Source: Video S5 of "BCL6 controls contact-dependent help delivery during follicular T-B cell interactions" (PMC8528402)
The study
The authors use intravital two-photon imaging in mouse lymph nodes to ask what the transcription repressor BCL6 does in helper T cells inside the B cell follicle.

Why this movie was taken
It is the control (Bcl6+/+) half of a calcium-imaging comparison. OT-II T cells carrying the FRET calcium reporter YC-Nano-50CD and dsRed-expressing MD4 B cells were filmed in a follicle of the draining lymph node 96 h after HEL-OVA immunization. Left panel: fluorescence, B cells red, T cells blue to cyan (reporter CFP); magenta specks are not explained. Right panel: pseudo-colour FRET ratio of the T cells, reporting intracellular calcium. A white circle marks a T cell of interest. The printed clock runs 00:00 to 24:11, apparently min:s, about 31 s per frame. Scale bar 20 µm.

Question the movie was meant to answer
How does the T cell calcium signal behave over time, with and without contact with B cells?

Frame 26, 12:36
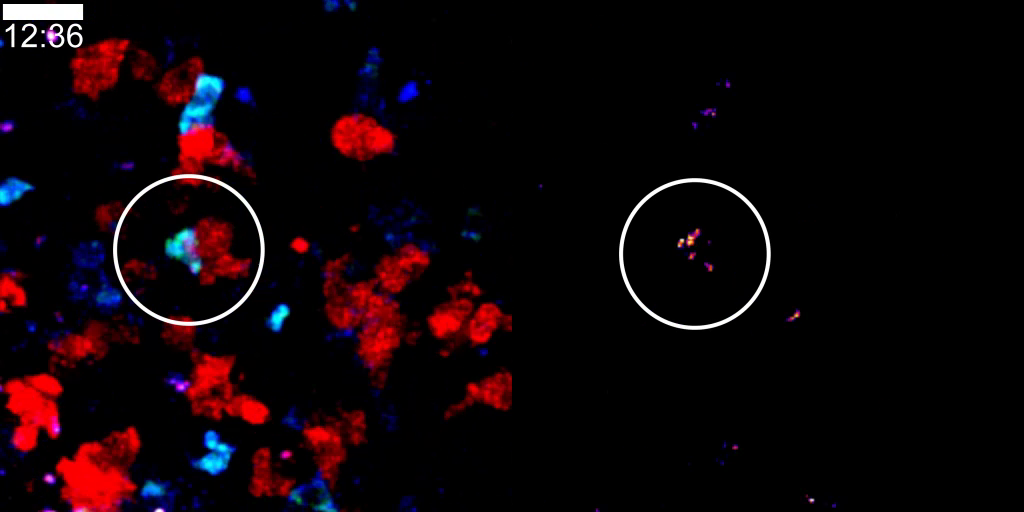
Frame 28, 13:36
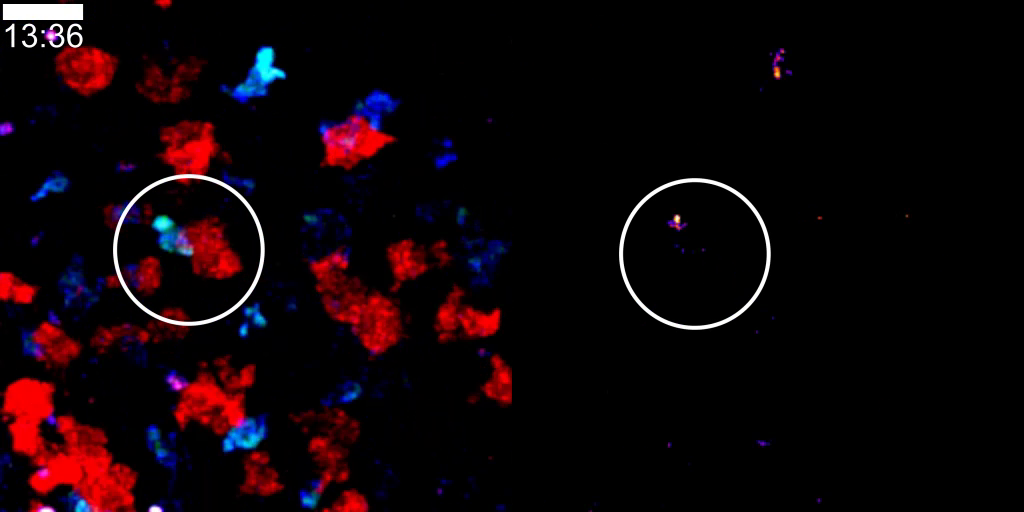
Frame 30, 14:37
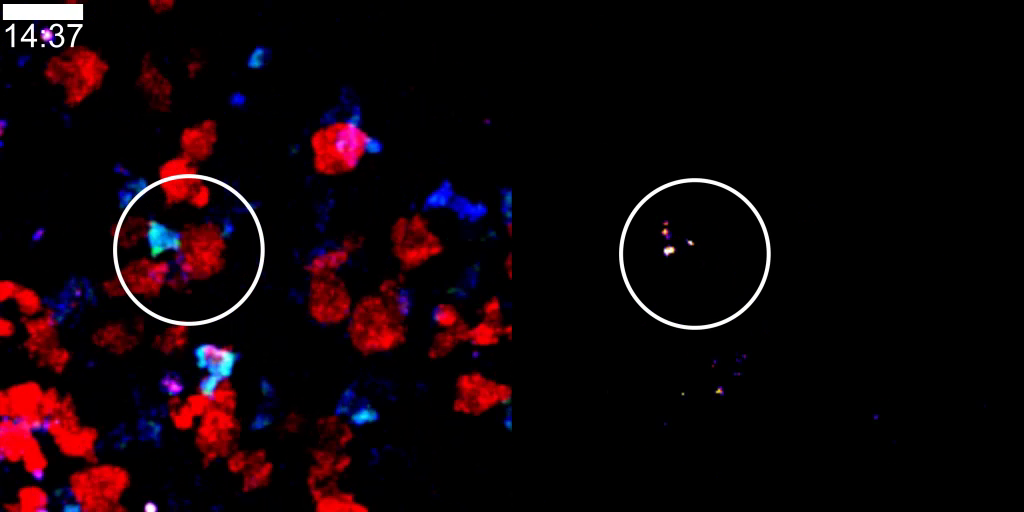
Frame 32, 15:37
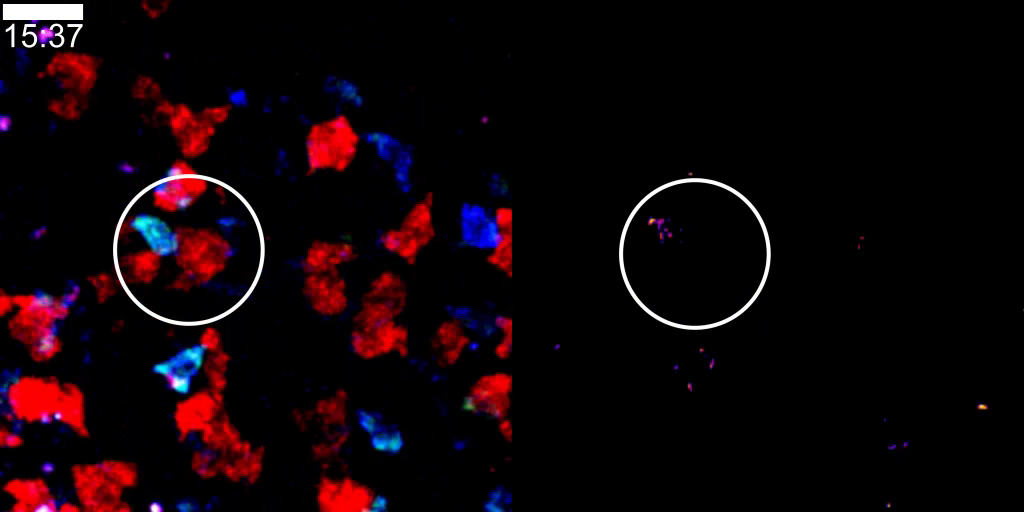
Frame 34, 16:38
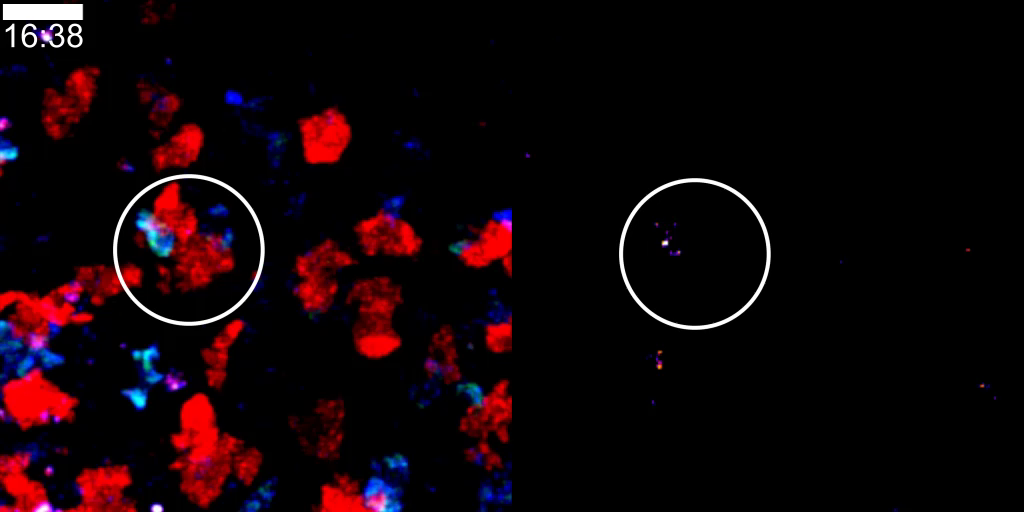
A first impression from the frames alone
Deep, brief calcium lull in an attached T cell, not shared by its neighbour. Frames: at 15:07 the circled cell drops to specks and looks CFP-dominated, yet it still touches its B cell. Moderate puncta return at 15:37 and a stronger signal at 16:08. The T cell below keeps puncta at 15:07, so a global loss of light or ratio sensitivity is unlikely. Inference: receptor triggering or calcium entry paused while adhesion held, which would mean a stable contact contains separate signalling bouts. The two-lobed shape at 15:07 suggests that remodelling, or a second T cell overlapping, contributed.

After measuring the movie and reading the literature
One-frame calcium dip, exaggerated by the display
One helper T cell touching a B cell seems to lose its calcium signal for a single half-minute frame, but the underlying colour ratio falls only modestly to its resting level, and this one event cannot show whether signalling truly paused.

This is one event in one T cell. Raw z-planes and faster sampling, which the claim needs, are not available.

The circled cell does go nearly dark in the ratio panel at 15:07: heat runs 169, 110, 5, 58, 124 over frames 29-33. The left panel carries CFP and FRET-YFP, so the ratio can be estimated without the display threshold. It runs 0.88, 0.74, 0.62, 0.68, 0.83, survives four segmentation thresholds, and at its lowest matches the cell's resting 0.54-0.65. From frame 30 to 31 the ratio fell 16% but heat fell 95%. Heat climbs steeply with ratio across other cells, so the display turns a modest fall into a blackout.

The neighbour does not show what was claimed. Its ratio at 15:07, 0.62-0.66, equals that of the circled cell. It was never elevated, so it only rules out loss of light or display.

Is it noise? Single drops of this size are common: 7 of 44 steps in other S5 cells and 9 of 108 in S6. Drop-and-rebound is not: 5 of 87 three-frame tracks, and none of 7 with sustained B cell contact. That result went against my first reading, and makes a real, brief fall more plausible.

Did adhesion hold? The cell still touches red, but at 15:07 it is drawn into two lobes. With a clean mask, edge touching any B cell is lowest then (28 px), while partner-side edge stays 22, 22, 29, 27 px over frames 30-33. My earlier statement that partner contact collapsed and regrew was a masking error. Contact and ratio show no relation after detrending. Contact in a flat projection is not adhesion, and receptor triggering was not measured.

Best explanation (about 50%): a brief, moderate ratio fall of a known fluctuating kind, exaggerated by the display. A depth, saturation or shape effect alone is about 30%; a pause with adhesion held about 16%.

Fig 3A skips 15:07, and Fig 3B,C plot only per-contact summaries; Fig 2 and Fig S7 show no calcium trace. The nearest paper opened, PMC7084896, found calcium oscillations in 13 of 17 T cells joined to B cells, about one cycle per 28 s. Sampling that every 30 s would give irregular dips (inference). Lymph node T cells also show spontaneous calcium transients without specific antigen (PMC5747518). What is left as new is only the setting: one possible lull in a living follicle. The most likely in vivo precedents, Liu 2015 and Shulman 2014, could not be read.

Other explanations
(a) Measurement only, about 30%: cell split or moved in depth, CFP clipping (24% of pixels), dim inner lobe, processed RGB. FOR: lobes coincide with the dip. AGAINST: unsaturated pixels fall more, 0.74 to 0.50-0.56.
(b) Receptor triggering or calcium entry paused while adhesion held, about 16%. FOR: partner-side edge is 22, 22, 29, 27 px in frames 30-33 while ratio runs 0.74, 0.62, 0.68, 0.83; no detrended contact-ratio relation (rho 0.05). AGAINST: total red edge is lowest at frame 31; touching in 2D projection is not proof of adhesion; 1 event; triggering not measured.
(c) Dip caused by loss of contact area, about 3%. FOR: total red edge minimum at frame 31. AGAINST: partner side not specially low; rho 0.05 after detrending.
(d) Replacement or overlap by another T cell, about 1%. AGAINST: roughly conserved CFP and continuous position.
(e) Global light loss, under 1%: panel means steady.

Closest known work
PMC7084896 (opened), nearest: 13 of 17 D10 T cells conjugated with CH12 B cells showed calcium oscillations, against 6 of 20 lone cells, at 0.036 Hz. Same: T cell calcium rising and falling while joined to a B cell. Differs: in vitro, Fura-2, T cell line, repeated cycles. Left as new: only the setting (a follicular helper T cell in a living follicle) and a single dip.
PMC5747518 (opened): spontaneous calcium transients of T cells in lymph nodes without specific antigen, so fluctuation need not report receptor triggering.
PMC9942117 (opened): T cells integrate separated calcium pulses; optogenetic.
PMC6099157 (opened): review citing calcium rises in Tfh cells in germinal centres.
PMC3784497: abstract only. Liu 2015 and Shulman 2014, the likely closest in vivo papers, were not found and are unread.

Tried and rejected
Withdrawn: my claim that partner contact shrank from 59 to 13 px and regrew to 60; those masks contained other objects. The clean mask shows 22 px at frames 30 and 31. Withdrawn: 'equally sharp blackouts in other cells' as proof of an ordinary event; single drops are common but drop-and-rebound is 5 of 87. First noise estimate included remnants of the circle and was redone. Frames 13 and 36 in a check merged with the circle and were dropped. Contact-ratio correlation, raw rho 0.51-0.57, vanishes after detrending (0.05). Global light loss, repeated frames and segmentation dependence rejected.

